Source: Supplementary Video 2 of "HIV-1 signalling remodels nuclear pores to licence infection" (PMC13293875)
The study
The authors use resting CD4+ T cells isolated from human blood and test whether contact with the HIV-1 envelope protein (Env), as happens when an infected cell touches an uninfected one, affects the early steps of infection. To mimic contact, they use 5 µm beads coated with Env; uncoated (empty) beads are the control.

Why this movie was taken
It is the Env-bead example, paired with an empty-bead movie. The cell was incubated with Env beads for 1 h, then challenged with HIV-1 whose capsid protein carries mStayGold (green). Magenta is NucSpot650, a live nuclear dye. The white circle marks the virion the authors tracked. Live super-resolution imaging (iSIM) at 37 °C, one time point every 2 min for 4 h, cropped to one cell and corrected for drift. The printed clock (h:min:s) runs from 00:24:00 to 04:00:00. The length of the white scale bar is not stated for this movie, nor whether frames are single planes or projections.

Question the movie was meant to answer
Where is the tracked virus particle relative to the nucleus over time in a cell exposed to Env beads?

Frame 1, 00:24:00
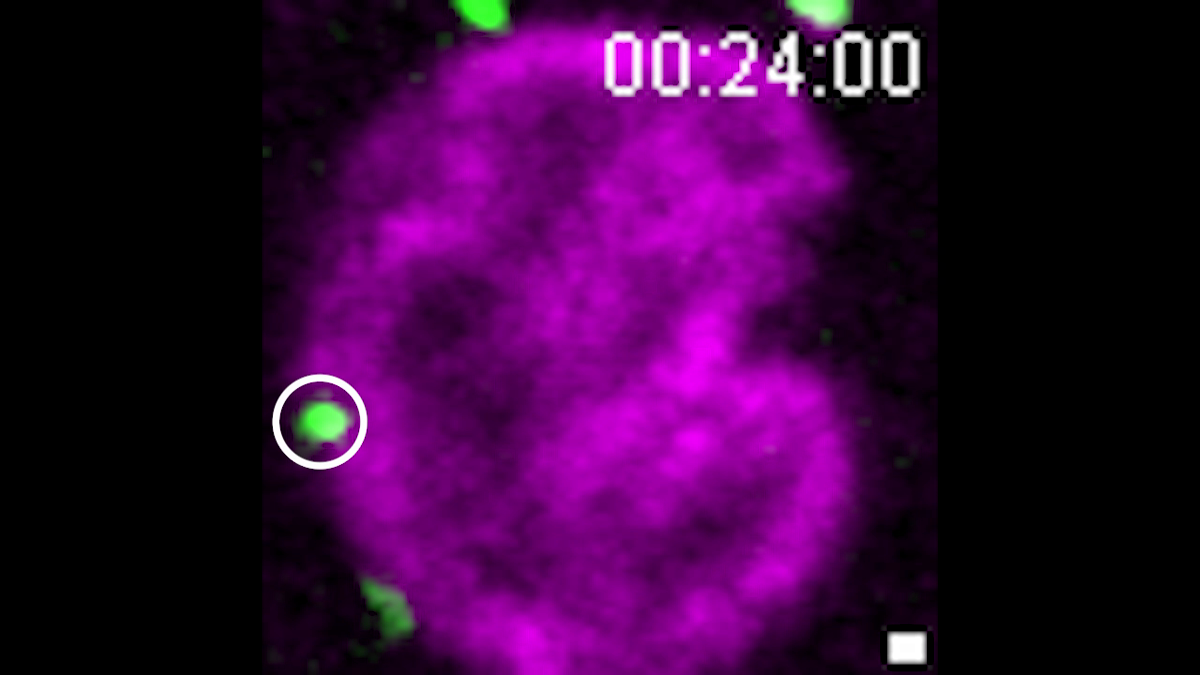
A resting CD4+ T cell is small and quiescent, with a thin shell of cytoplasm around a nucleus that nearly fills it. HIV-1 enters by Env binding CD4 and a co-receptor and fusing the membranes, which releases the cone-shaped capsid. From other work, capsids travel along microtubules, dock at nuclear pores and can pass through largely intact, while reverse transcription proceeds inside them. Resting cells resist these steps, partly through scarce nucleotides and dense cortical actin. The experiment asks whether earlier Env contact, which can signal through CD4 and co-receptor, changes that early journey; the beads themselves are not identifiable here.

At 24 min, NucSpot650 shows an intact interphase nucleus, with denser chromatin along much of its rim and dimmer areas that may be nucleoli or looser chromatin. A deep cleft indents one side; in lymphocytes such a cleft often houses the centrosome, though nothing here labels it. The tracked capsid signal sits at the outer nuclear margin, roughly opposite the cleft, and has not entered. Because the cytoplasm is so thin, this particle could be an unfused virion at the plasma membrane, one in an endosome, or a released core near the envelope; capsid label alone cannot distinguish these. Other capsid-positive particles also lie around the nuclear periphery.

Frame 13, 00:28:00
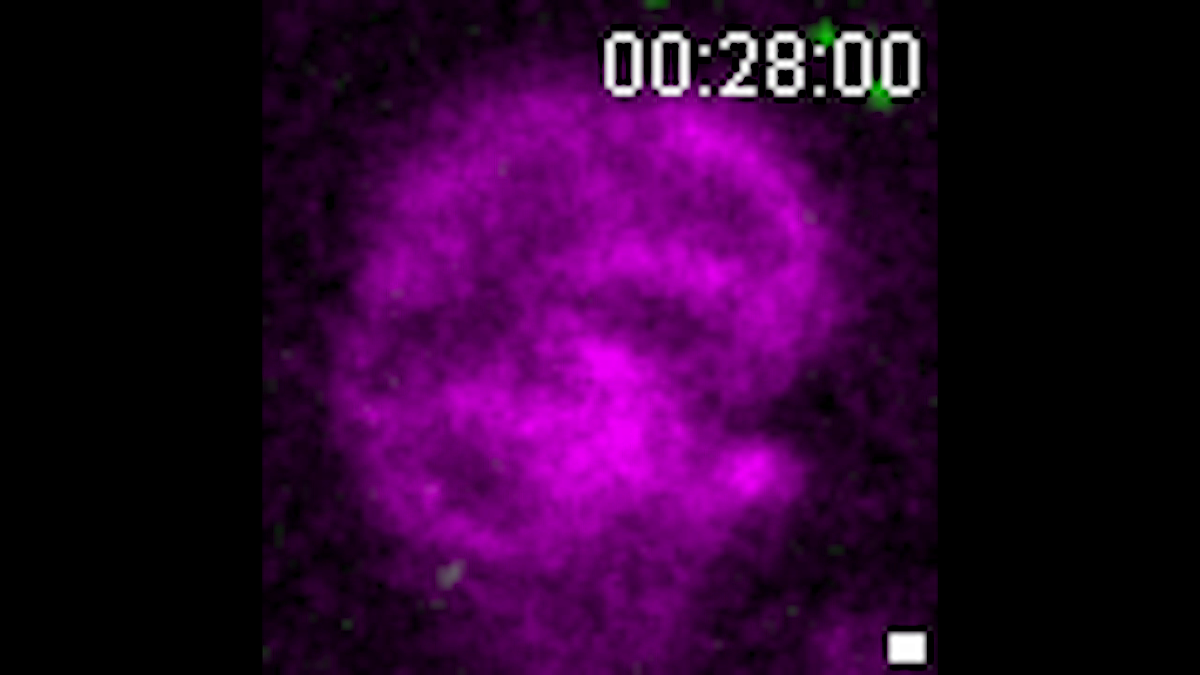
The tracked capsid stays at the nuclear border for the first two minutes, and then this movie loses sight of it. At 26 min the particle has shifted only slightly and looks elongated, lying against a shallow dip in the NucSpot650 rim. That fits a virion or core confined in the thin cytoplasm or at the cell surface, but it is not evidence of pore docking or entry.

By 28 min the tracked particle and its circle are gone, and the other bright capsid signals have faded or vanished too. The nucleus also shows a smaller, blurrier outline, a different chromatin pattern and a displaced cleft. Because everything changed together within two minutes, the cell has probably rolled or moved in depth, or the focus shifted, so that a different level of the nucleus is now in view. Uncoating, degradation or nuclear import would not be expected to affect every particle and the chromatin pattern at once. The particle's position is therefore unknown at this time point.

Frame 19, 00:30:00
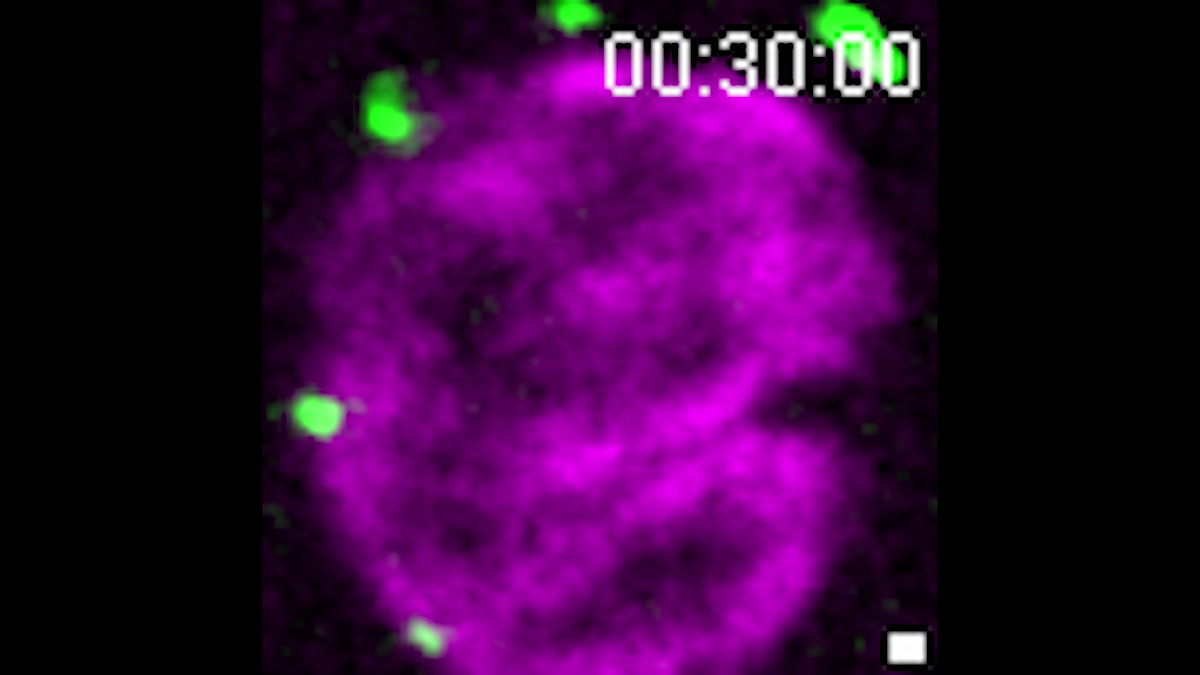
The capsid-positive particles were not lost. Several are bright again around the nuclear periphery, and the NucSpot650 outline has returned larger and sharper, with a distinct cleft. Because virus and nucleus came back together, this supports the earlier reading that the 28 min view caught a different level of the cell. Capsids do not disassemble and re-form in two minutes, and real swelling of a resting nucleus would not restore the particles.

One particle now sits on the nuclear margin opposite the cleft, where the tracked one was last seen. It is probably the same virion, but no circle marks it and the gap at 28 min breaks the track. Another lies further along the same rim, and the rest are at or just beyond the nuclear edge. No bright particle is clearly inside the chromatin, so this frame gives no evidence of nuclear entry. Particles at the rim could still be unfused virions, endosomal virus or released cores.

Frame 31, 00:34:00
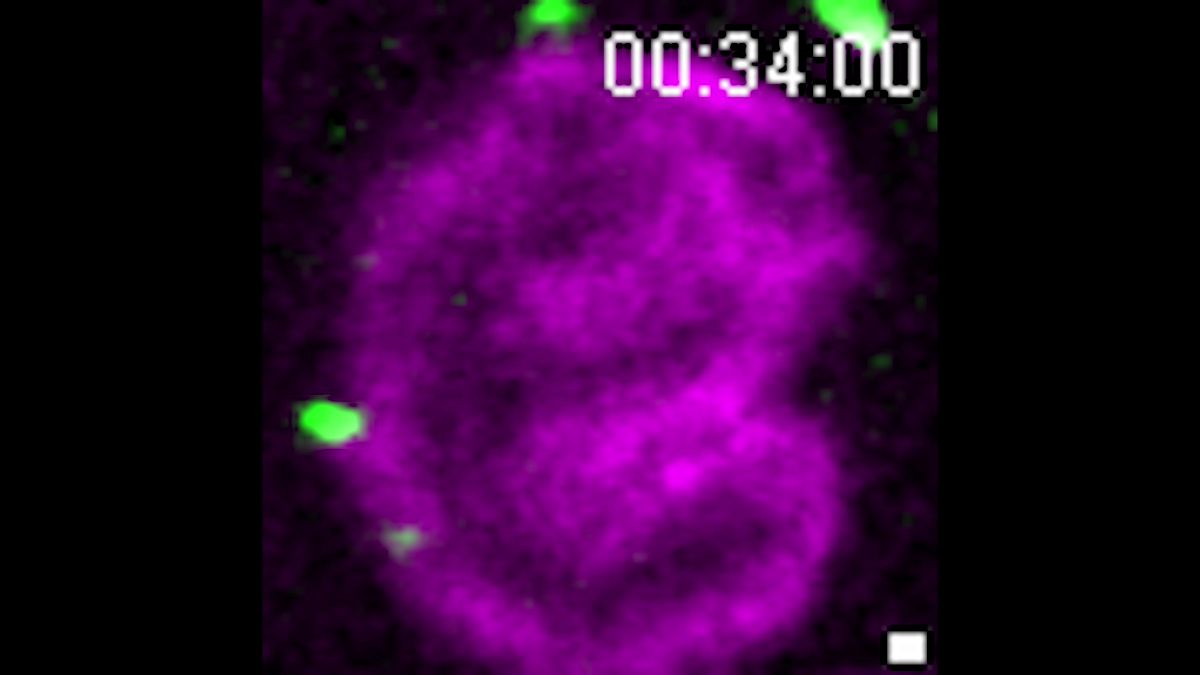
The virus particle opposite the cleft stays at the nuclear border through all three time points, so nothing here indicates entry. It moves only slightly and ends just outside the NucSpot650 rim, as expected for a virion or core confined in the thin cytoplasm or at the cell surface.

Its neighbours are less stable. One capsid signal further along the margin dims at 32 min and is gone by 34 min. It probably left the imaged depth or detached, although capsid loss cannot be excluded. On the other side of the persistent particle, the rim particle seen at 30 min is no longer there, and a faint spot overlaps the peripheral chromatin at 34 min. This could be the same particle, but its path is unclear, and overlap could mean a position above or below the nucleus rather than inside it.

The nucleus looks somewhat narrower, and its slit-like cleft opens into a broad notch. The cell is probably tilting or its nucleus deforming, which would also bring particles in and out of view.

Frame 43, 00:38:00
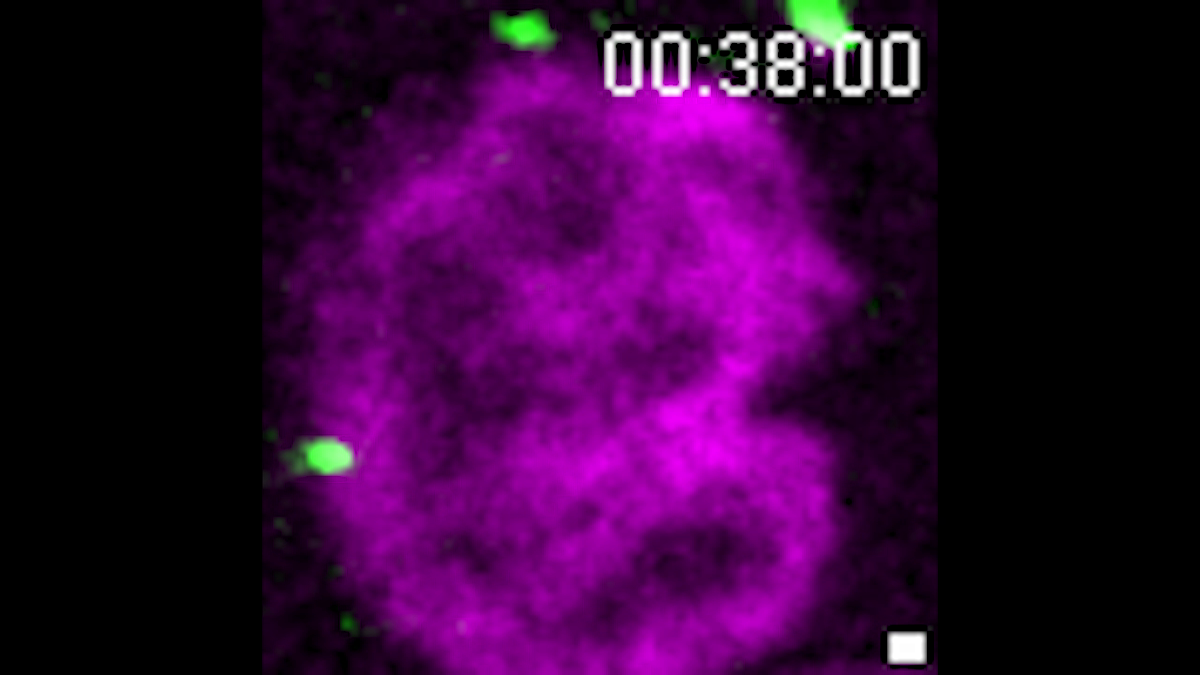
The persistent virus particle remains at the nuclear border and still gives no sign of entry. Relative to the nucleus it slides along the margin by about half its own width, while the nucleus itself shifts in much the same direction. By 38 min the particle touches or slightly overlaps the edge of the NucSpot650 signal. That closer contact comes from the nucleus, whose margin shifts outward there while the particle does not move inward. Contact made this way need not mean pore docking, and an unfused virion pressed against the thin cytoplasm could look the same.

The faint capsid signal over the peripheral chromatin is smaller but no dimmer at 36 min, and is not visible there by 38 min. This gives no support for stable nuclear entry; a particle leaving the imaged depth is the likeliest explanation, though capsid loss remains possible.

The upper lobe becomes more angular as its outer edge on the cleft side draws in, and the chromatin pattern shifts while the cleft persists. The nucleus is probably still tilting or being deformed, perhaps by cytoskeletal forces, which are not labelled here.

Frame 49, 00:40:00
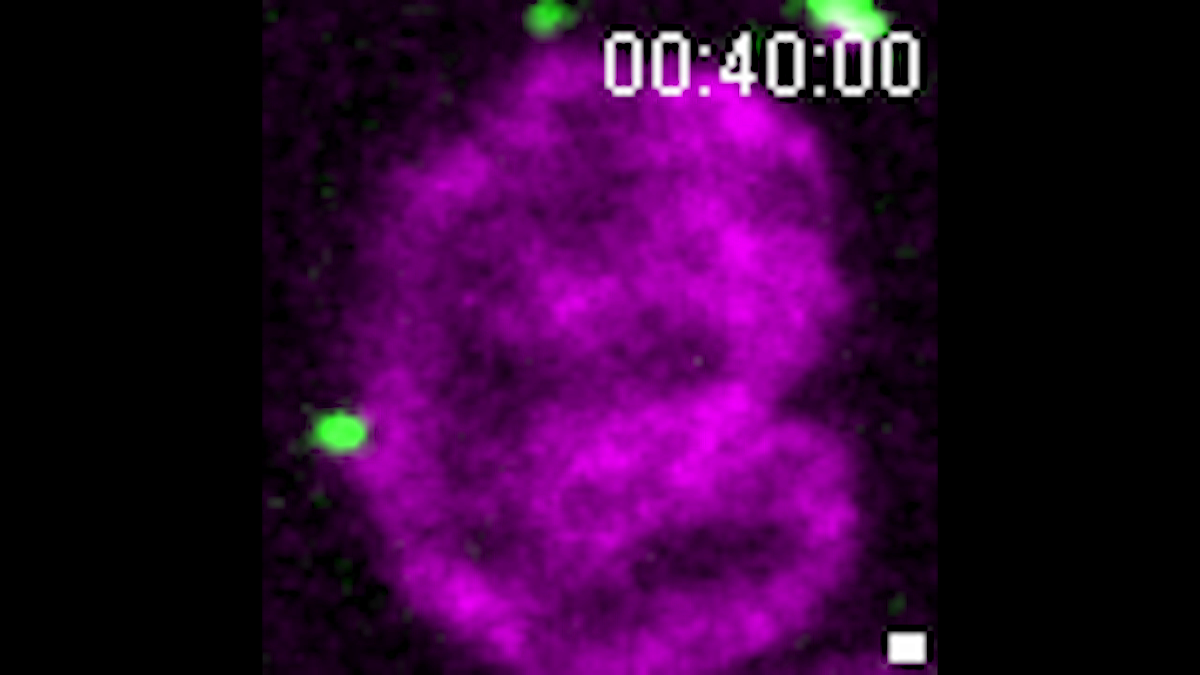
The persistent virus particle stays outside the nucleus, and its slight overlap with the chromatin edge at 38 min did not lead to entry. By 40 min it abuts the NucSpot650 rim from the outside as a compact capsid signal. The nucleus and the particles beyond its far end have shifted together in roughly the same direction, so most of the movement is probably the whole cell moving or residual drift. The nuclear margin beside the virus has moved inward further than the particle followed, which weakens any reading of the earlier contact as firm docking at a pore. A virion at the cell surface, or a core in the thin cytoplasm, could still lie here.

The pointed corner of the upper lobe rounds out again and the notch narrows, while the large chromatin-poor region in the lower lobe keeps its place. The nucleus is therefore probably deforming or tilting modestly, with no sign of a large rotation.

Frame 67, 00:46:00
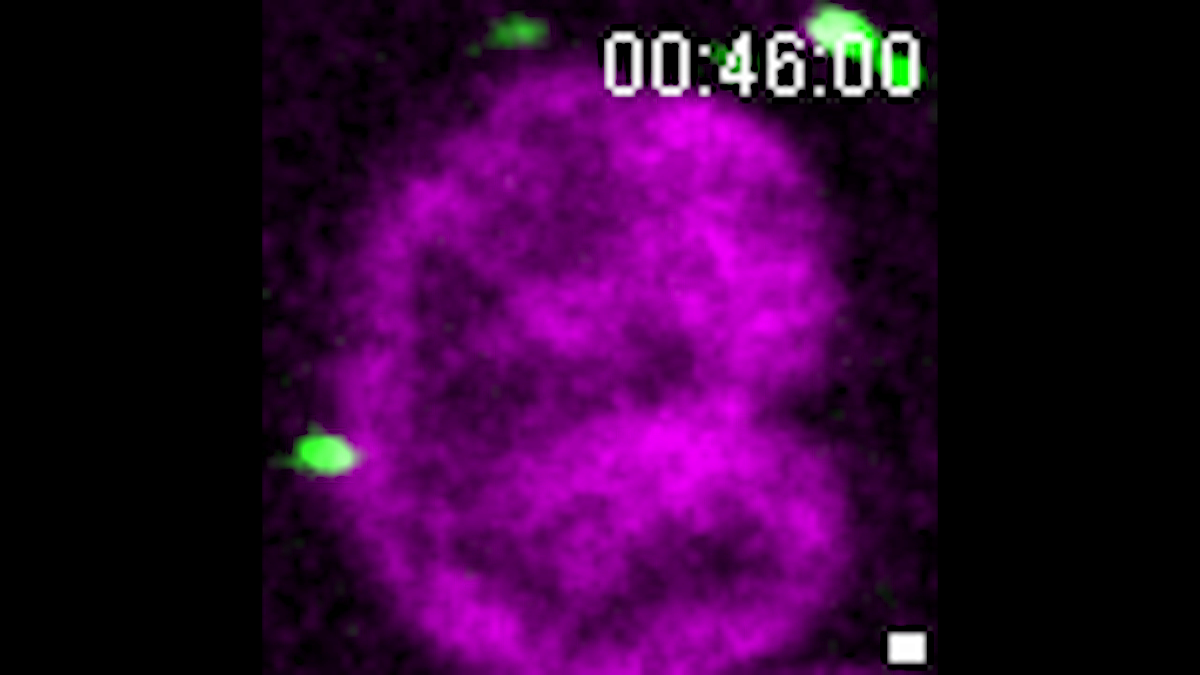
The tracked virus particle stays at the nuclear border for another six minutes and moves with it. From 42 min its inner side touches or slightly overlaps the NucSpot650 edge, and by 46 min both particle and margin have shifted outward by about half the particle's width. This shared movement fits a virion or core held in the thin layer between nucleus and cell surface. It makes the looser contact at 40 min weaker evidence against attachment, but it does not show pore docking, since a surface virion carried by the cell would move the same way.

Beyond the far end of the nucleus, one capsid signal dims and stretches, while the brightest cluster spreads into at least two parts, probably several virions separating or tilting into view. The upper lobe becomes rounder, but the cleft and the chromatin-poor region below it persist, so the nucleus is probably deforming or tilting slightly. No capsid signal is seen inside it.

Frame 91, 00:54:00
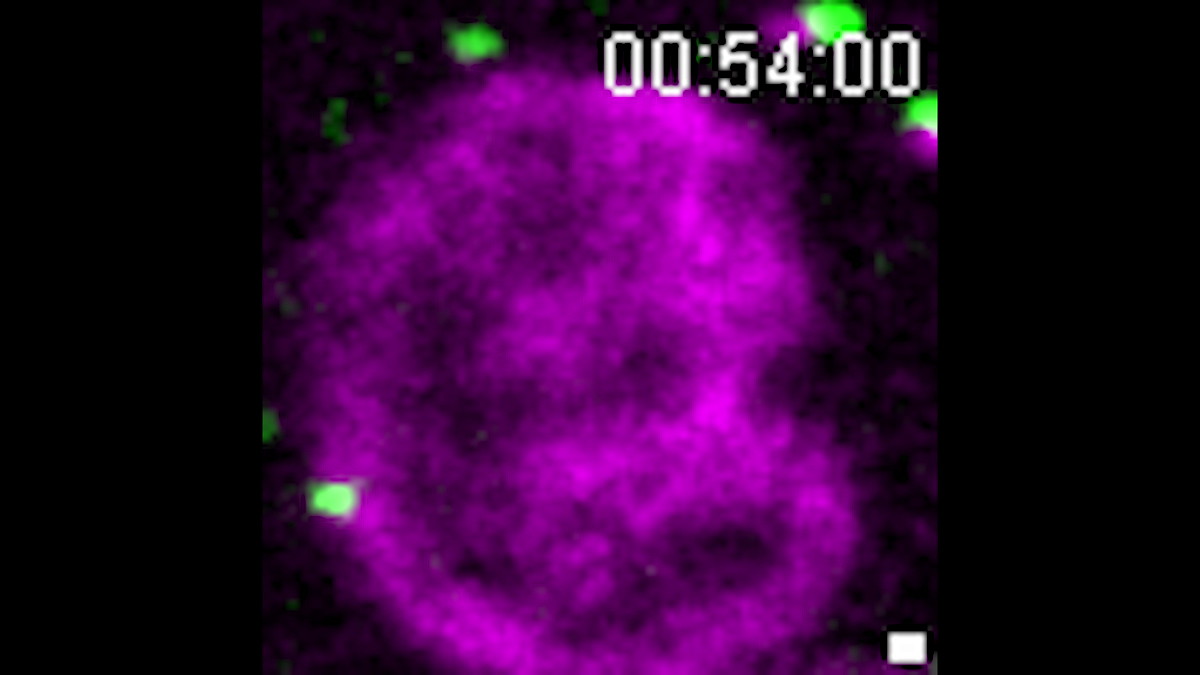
The tracked virus particle is carried along the nuclear margin and still does not enter the nucleus. Over eight minutes it slides about its own width along the rim, in small steps. The cleft and the capsid-positive particle beyond the far end shift in the same rotational sense, so the nucleus, and perhaps the whole cell, has probably turned slightly. Such shared motion fits a virion or core held at the cell surface or in the thin cytoplasm; active transport along microtubules would be expected to move it relative to the nucleus.

The nucleus also deforms: the upper lobe draws in on the cleft side and spreads outward on the virus side. By 54 min the particle slightly overlaps the bulging chromatin edge, which again need not mean docking.

The bright cluster near the far end has separated into two objects, supporting several virions or aggregates. NucSpot650 signal beside both could be DNA-containing debris, or motion between exposures.

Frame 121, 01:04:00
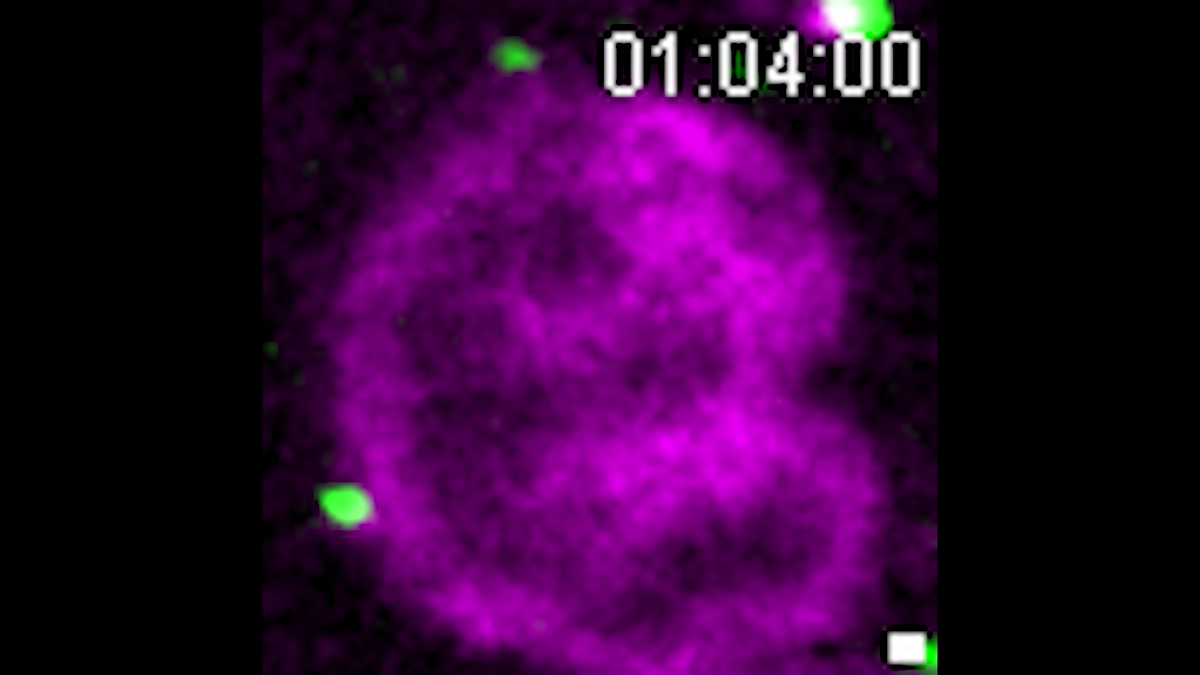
The tracked virus particle stays outside the nucleus, now about 40 minutes into its track, and the slight overlap at 54 min did not become entry. From 58 min the nucleus shifts steadily away from the virus side. The particle follows only partway, so by 64 min it sits mostly outside the NucSpot650 rim, just touching it. As at 40 min, this looser coupling argues against firm docking at a pore, though a small tilt could alter the apparent contact. A virion on the cell surface or a core in the thin cytoplasm both still fit.

The upper lobe draws in on its virus side and bulges on its cleft side, while the cleft and the lower chromatin-poor region persist. The nucleus is therefore probably being displaced and reshaped together, perhaps by cytoskeletal forces.

One of the two separated capsid objects passes out of view. The other keeps NucSpot650 signal beside or over it for ten minutes, which favours attached DNA-containing debris over motion between exposures.

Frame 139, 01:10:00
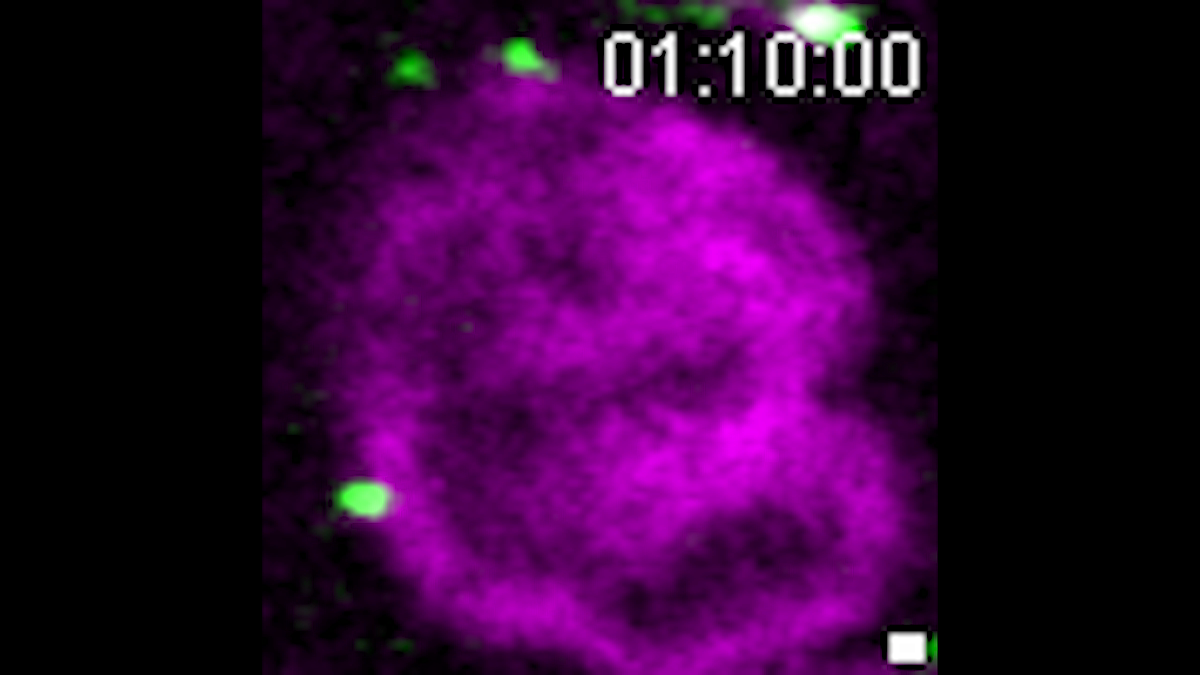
The nucleus moves further away from the virus side, and this time the tracked virus particle goes with it, staying at the outer nuclear margin without entering. Virus and rim hold still until 66 min, then both shift by a third to half of the particle's width by 70 min, still just touching. This makes the lag seen before 64 min weaker evidence against attachment, but a surface virion or a core carried in the thin cytoplasm would move the same way.

The nucleus is probably also tilting. The chromatin rim of the upper lobe fades on the virus side and its chromatin-poor area becomes less distinct, while the lower one sharpens and the cleft persists. A second capsid signal appears near the far end, faint at 68 min and brighter by 70 min, probably a virion coming into the imaged depth.

NucSpot650 now overlaps most of the bright capsid object beyond the far end, further supporting virus associated with DNA-containing debris.

